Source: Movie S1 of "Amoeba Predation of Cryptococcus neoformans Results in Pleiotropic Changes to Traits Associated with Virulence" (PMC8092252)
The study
The authors grow three strains of the yeast Cryptococcus neoformans with the predatory amoeba Acanthamoeba castellanii on agar for about a month, pick surviving colonies, and compare these isolates with their parent strains in form, virulence-related traits, genome and behaviour with host cells.

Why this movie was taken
It follows up measurements of yeast cells collected from macrophage cultures. It shows isolate F4, an amoeba survivor derived from the environmental strain Ftc555-1, with macrophages (in the related assays, mouse bone marrow-derived macrophages at 37°C and 9.5% CO2). Another movie shows the parent strain as control. Single panel, greyscale, apparently phase contrast; no fluorescent marker is mentioned. The red arrows visible in the last frame were added by the authors. Red scale bar 50 µm. No clock is printed; the frame interval and total duration are not stated for this movie.

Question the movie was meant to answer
What happens over time to F4 yeast cells inside macrophages, and does their appearance change?

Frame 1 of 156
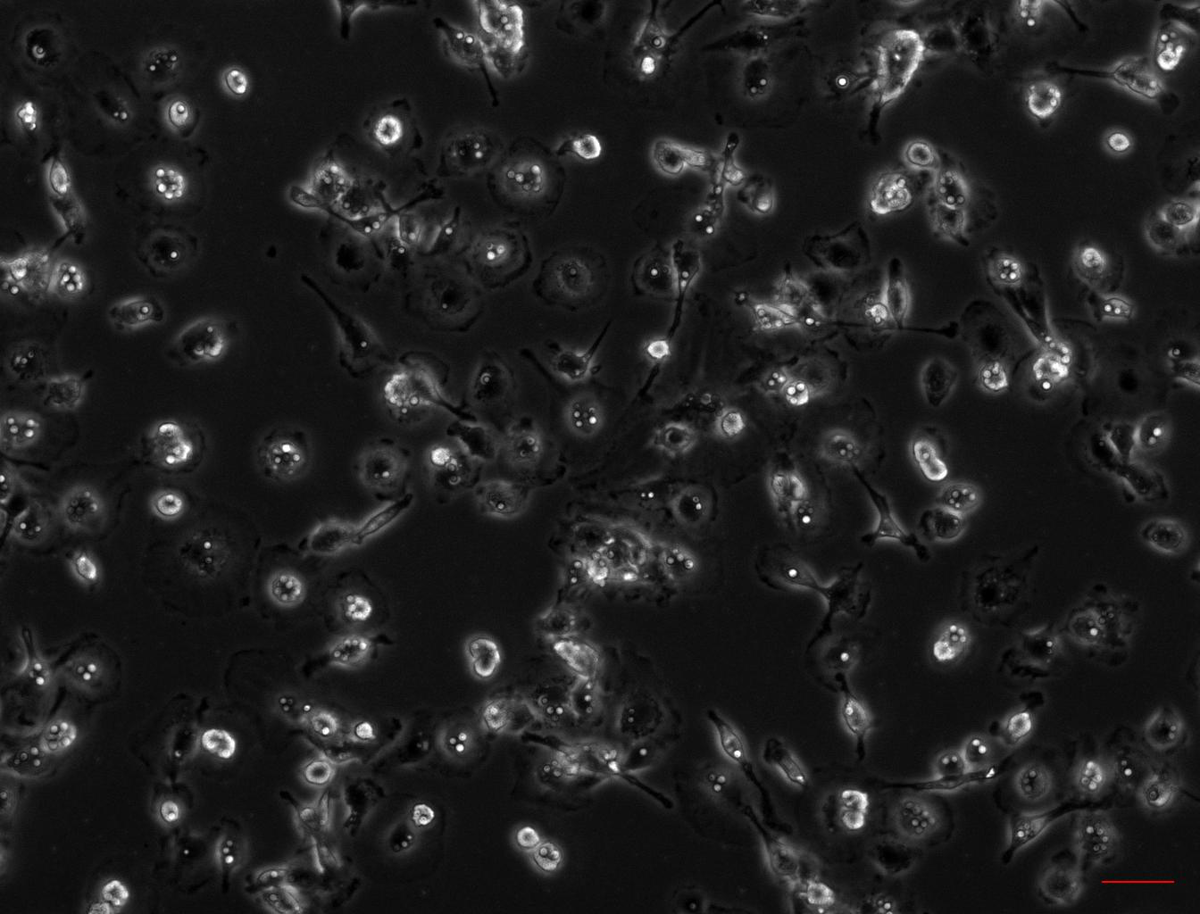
The macrophages here are professional phagocytes that have taken up the fungus, and the movie asks what F4 yeast do once enclosed. Many macrophages hold one to six smooth, round, refractile bodies about 5 µm across clustered near the cell centre. These are most likely F4 yeast, though some could be vacuoles or lipid droplets, and phase contrast alone cannot show whether each is inside a cell or on its surface.

In other work, a macrophage engulfs Cryptococcus into a phagosome that acidifies and attacks it with oxidants and hydrolases. The yeast resists with its polysaccharide capsule, melanin and stress defences, and can bud inside, lyse the host or leave by non-lytic expulsion. It can also enlarge its cell body and capsule, which makes it harder to engulf. Because amoebae kill yeast in much the same way, surviving them may have selected traits that matter here.

At the start, the host population looks mostly viable and adherent: some macrophages are spread thin with broad lamellae, others are elongated with processes, and a minority are rounded and bright, either loosely attached or stressed. The presumed yeast are small and fairly uniform, with no obvious giant cells, so this frame sets the baseline for later budding, enlargement or escape.

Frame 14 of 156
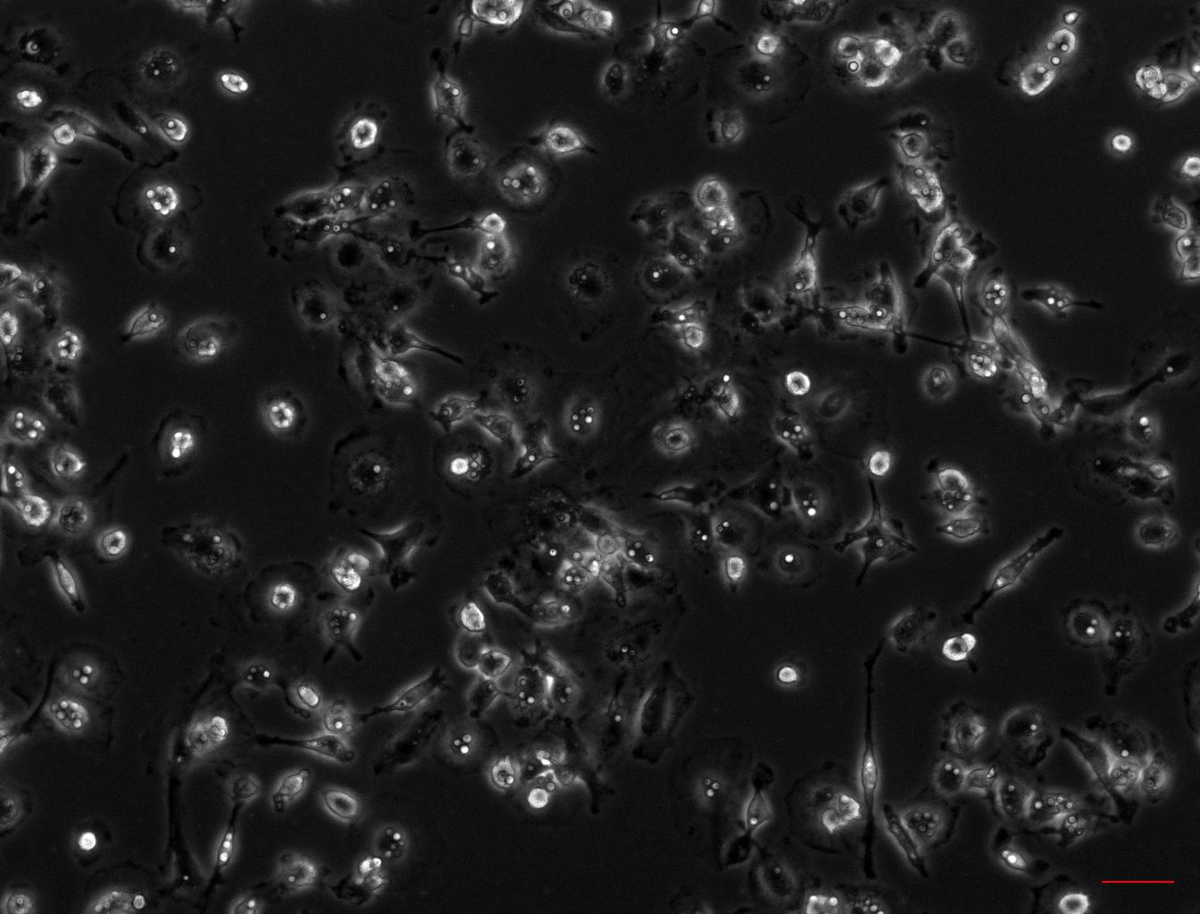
The macrophages are behaving as active, motile hosts, and the presumed yeast travel with them as cargo. Many cells stretch, retract and change neighbours, probably through actin-driven protrusion and rear contraction. One cell extends a long process and later shortens it, while a nearby cell carries its small cluster of refractile bodies along. This co-movement suggests the bodies are internal or firmly attached, though it still does not separate yeast from vacuoles.

A bright, rounded, peanut-shaped host cell pinches into two lobes that then move apart, one toward the tip of a branched neighbour and the other toward an adjacent cell. This is probably macrophage division, since bone marrow-derived macrophages can proliferate in growth factor, but two touching rounded cells separating would look similar.

The presumed yeast remain small, with no clear enlargement or widespread budding. Hosts carrying them still move and spread, so early infection has not visibly disabled most of them.

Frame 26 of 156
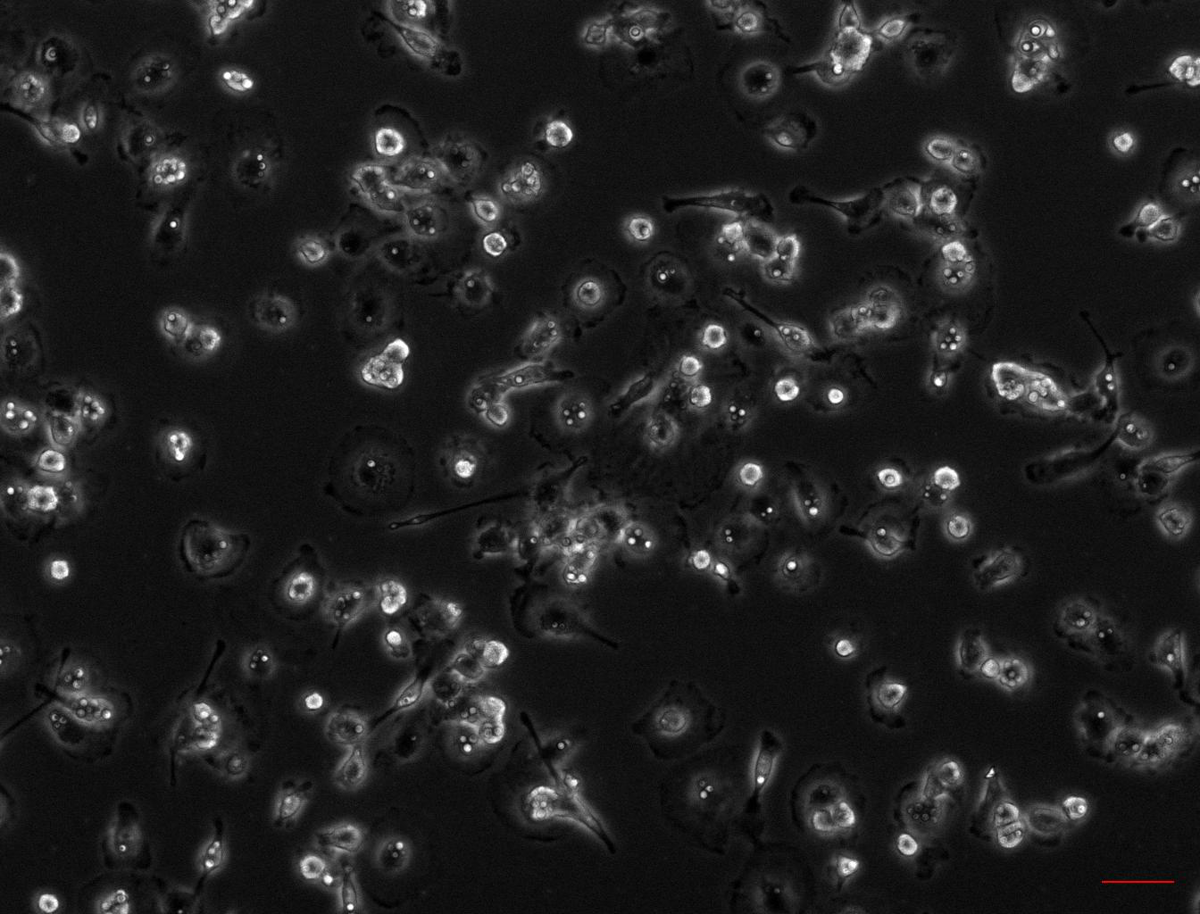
Some macrophages are pulling in from spread or stretched shapes to rounder, more compact ones, while the population as a whole keeps its mix of rounded, spread and polarised cells. The chain of elongated hosts that linked neighbours along one side has shortened into tight groups, one now a bright, smooth-edged mass full of round bodies. The hosts there probably lose adhesion while actomyosin contraction draws them in. Infection stress could cause this, but so could pre-division rounding or ordinary clustering. The compact mass may be aggregated or fused macrophages, which phase contrast cannot decide.

Motility persists: a macrophage at the edge of the central cluster extends a long, thin process over successive frames, and broad lamellae remain on other cells.

The presumed yeast show little change. One nearly stationary host keeps its small group of round bodies, each about 4 µm across, at about the same number and size, so I see no clear budding, enlargement or release there. The change so far is mainly in the hosts.

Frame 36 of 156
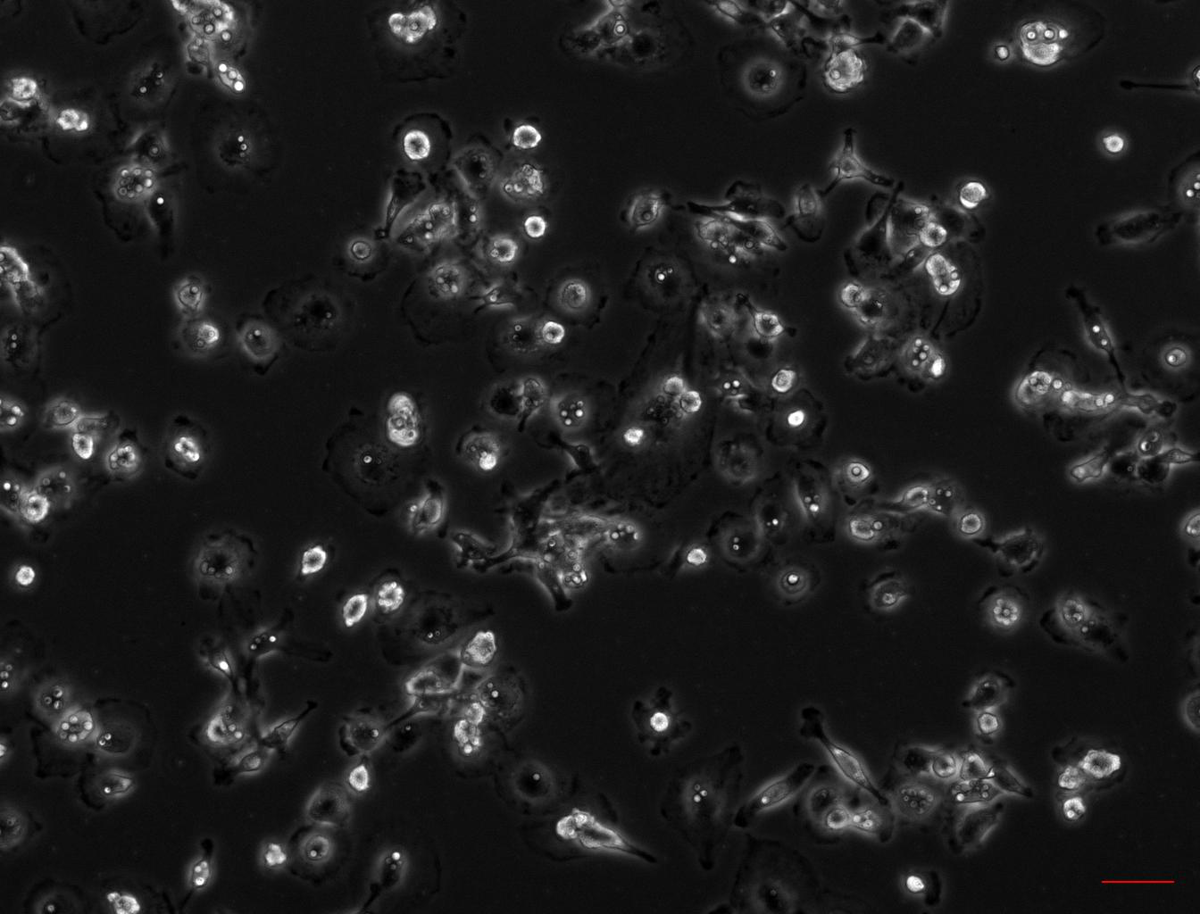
The macrophages are remodelling their shape in both directions, so rounding here is largely reversible. The compact, smooth-edged mass has opened into a stretched group with separate cells and a thin lamella, which argues against stable fusion or collapse there. Some hosts do stay rounded: one lobed, bright group keeps changing outline without spreading, possibly because it is weakly attached or stressed.

At the central cluster, the macrophage with the long process shortens it and draws in, and the cluster then puts out several broader dark protrusions. This fits alternating actomyosin contraction and actin-driven extension. Beside it, a very broad, thin host with a granular centre stays spread, perhaps a large or multinucleate macrophage.

The presumed yeast still lag behind this host activity. A nearly stationary macrophage keeps its round bodies at similar size, giving no clear sign of budding, enlargement or digestion. This could mean arrest, slow growth or simply too little elapsed time.

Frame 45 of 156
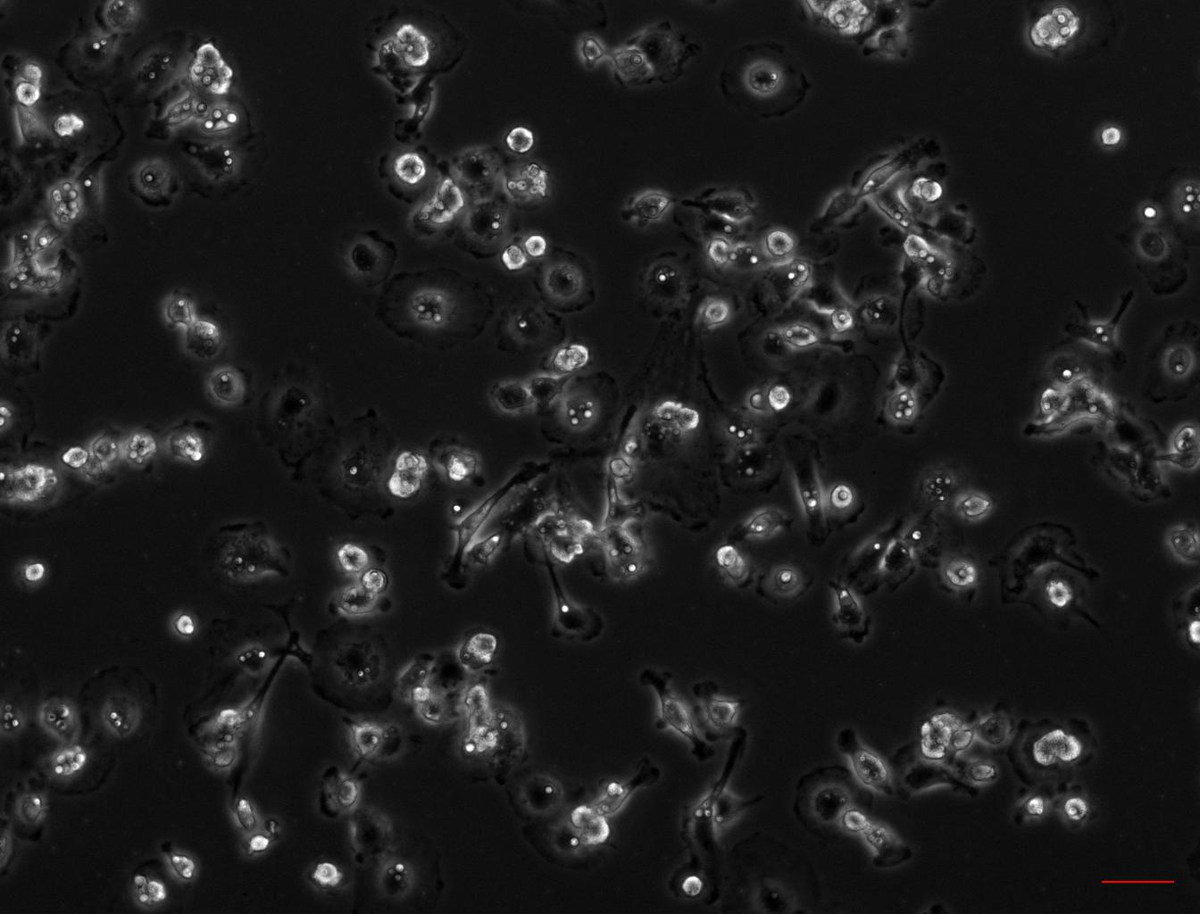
The macrophages remain strong enough to crawl and drag their cargo, so the presumed yeast they carry have not visibly disabled them. From the central cluster, one host pushes outward with its bright round body in its swollen front, still joined to the group by a thin trailing process, as expected when the front advances faster than rear adhesions release. Another, carrying several bodies, leaves the upper group with a similar tail, while neighbours align into long spindles.

A bright, compact macrophage low in the field, rounded over several frames, appears to flatten into a spindle, which strengthens the case that rounding alone is not death.

The presumed yeast still change little. The near-stationary host keeps its four bodies at similar size, and a broadly spread host retains its small central cluster. In another host, two bright bodies become three, but a body coming into focus or being rearranged explains this as well as budding. I see no convincing release or enlargement.

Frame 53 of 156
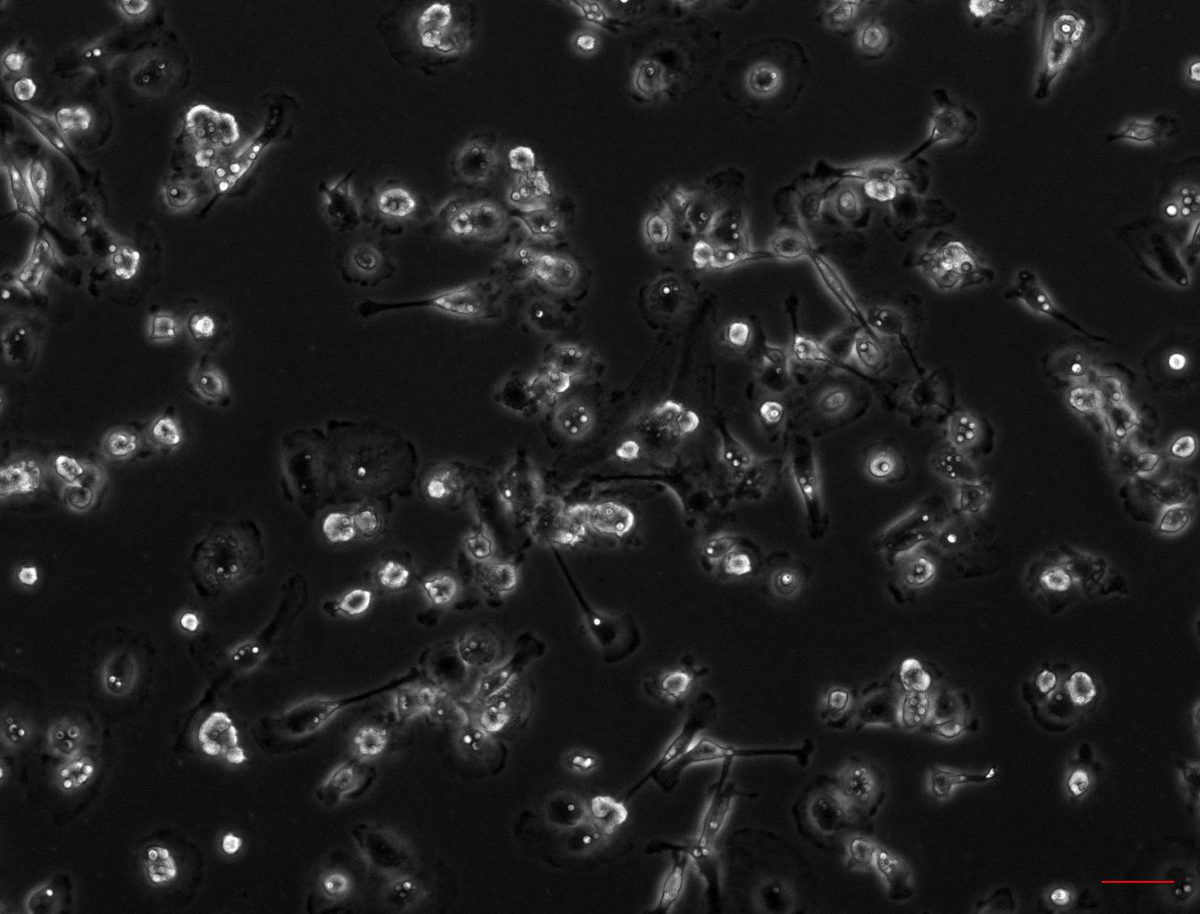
The infected macrophages keep switching between spread and polarised states while holding their cargo. The clearest case is the broadly spread host with a small central cluster, above and beside the central group. It stays disc-like at first, then draws in its lamella, narrows and puts out a long process, its round bodies now lined up in the slimmer cell body. This probably reflects actomyosin contraction on one side and adhesion at the tip, and the bodies' rearrangement with cell shape supports an internal position.

Separate loaded hosts also gather into one group, the upper cluster. A compact mass full of round bodies, joined to a host with several very bright ones, moves down onto a flat host that carries three small bodies; the three then travel together. Adhesion is enough to explain this, and fusion is possible.

The tethered host has moved farther from the central cluster and lengthened its tail without breaking free.

The near-stationary host's bodies remain similar in number and size. I see no convincing budding, enlargement or release, so hosts still change far faster than the presumed yeast.

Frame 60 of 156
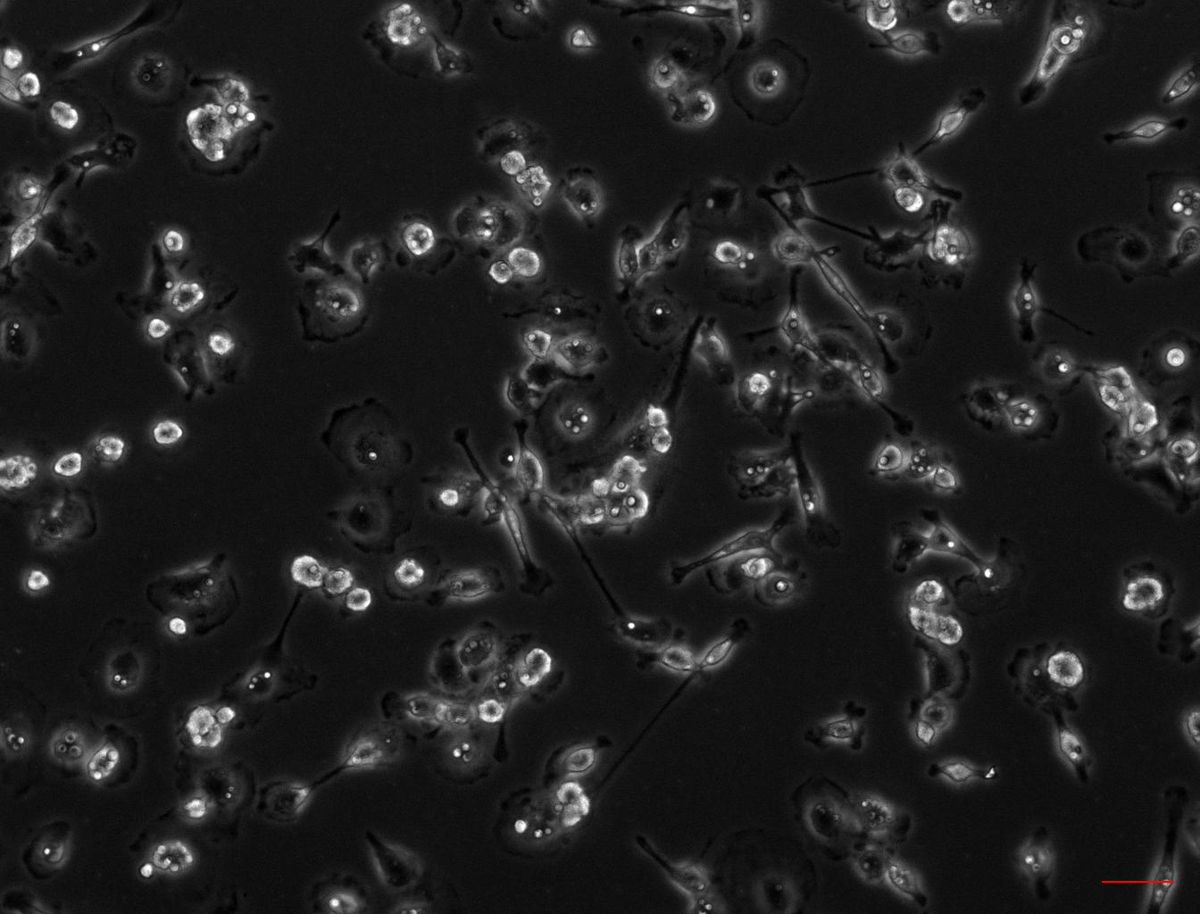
The macrophages complete whole cycles of migration while carrying their cargo. The host that had narrowed and put out a long process, above and beside the central group, first rounds up its body, then shifts it along the process and flattens at the new site. Its front adhesion probably held while myosin contraction pulled the rear in, so the process served as a step forward.

Elsewhere, rear release lags. The tethered host keeps its bright body and its thread to the central cluster, and a second host leaving the lower group trails a tail about 100 µm long as it reaches the first.

In a loaded host far from the central and upper clusters, one round body now stands out. Its bright core is about 5 µm, near the usual size, but a smooth ring roughly 20 µm across surrounds it. A capsule would look like this, and so would a roomy phagosome. This is the first yeast-like body with such a wide surround that I can follow.

The near-stationary host's bodies are unchanged, and clear enlargement of yeast cores is still absent.

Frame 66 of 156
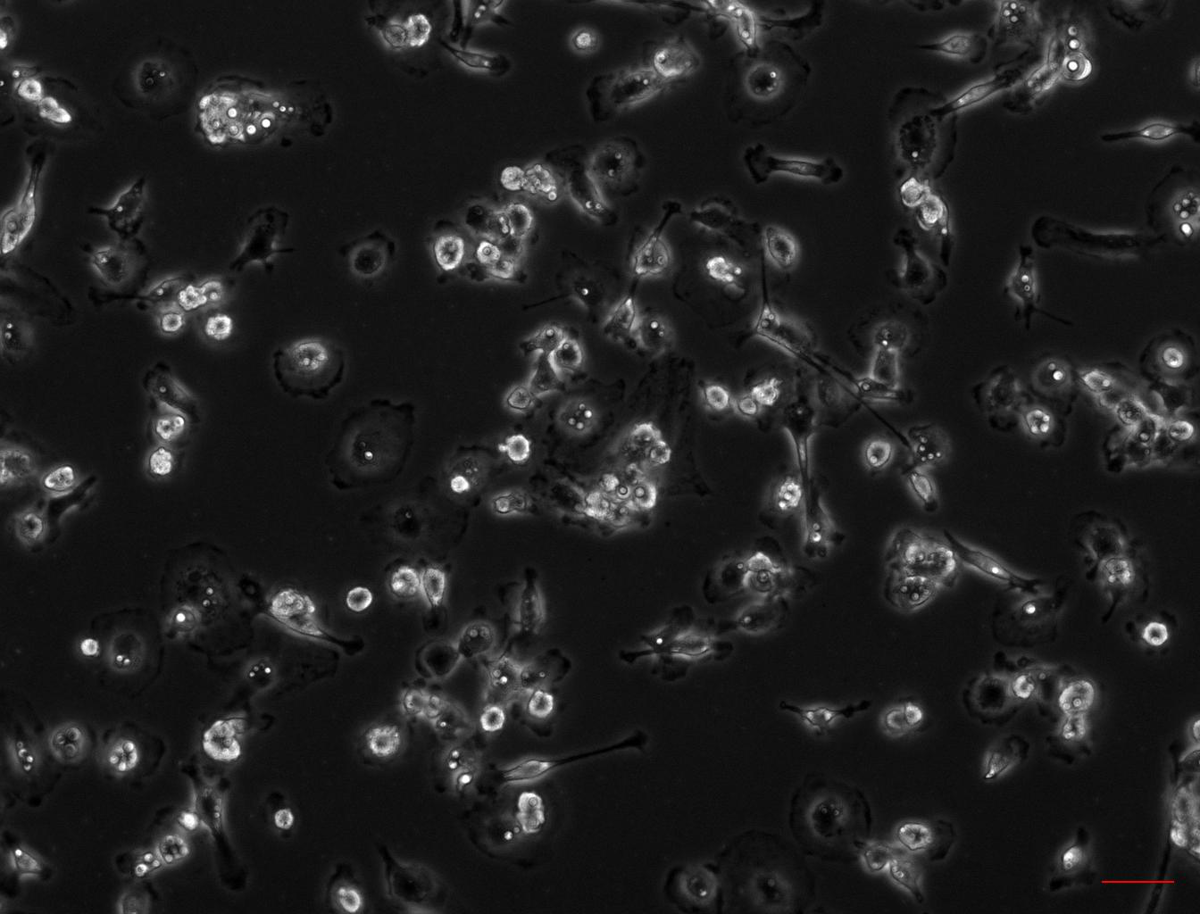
The macrophages now complete the rear release that had lagged. Both long threads disappear, first the tail from the lower group and then the tether to the central cluster, presumably as rear adhesions let go or the threads broke. No obvious burst or debris marks their loss, so this looks like ordinary retraction.

The central cluster turns its narrow dark process into a broad, thin lamella, consistent with branched-actin spreading. Beside the row of rounded hosts, one flattens and grows a tail, again showing that rounding is reversible.

In the upper cluster, spreading exposes more discrete round bodies than could be counted when it was heaped up. Three small ones at its edge match the trio carried by the flat neighbour that joined earlier, and flattening could bring others into view, so the higher count need not mean budding.

The near-stationary host keeps its bodies at similar size. In the far host the ringed body still has a core of 5–6 µm, so its wide surround is not matched by a clearly larger cell body. Release is not evident.

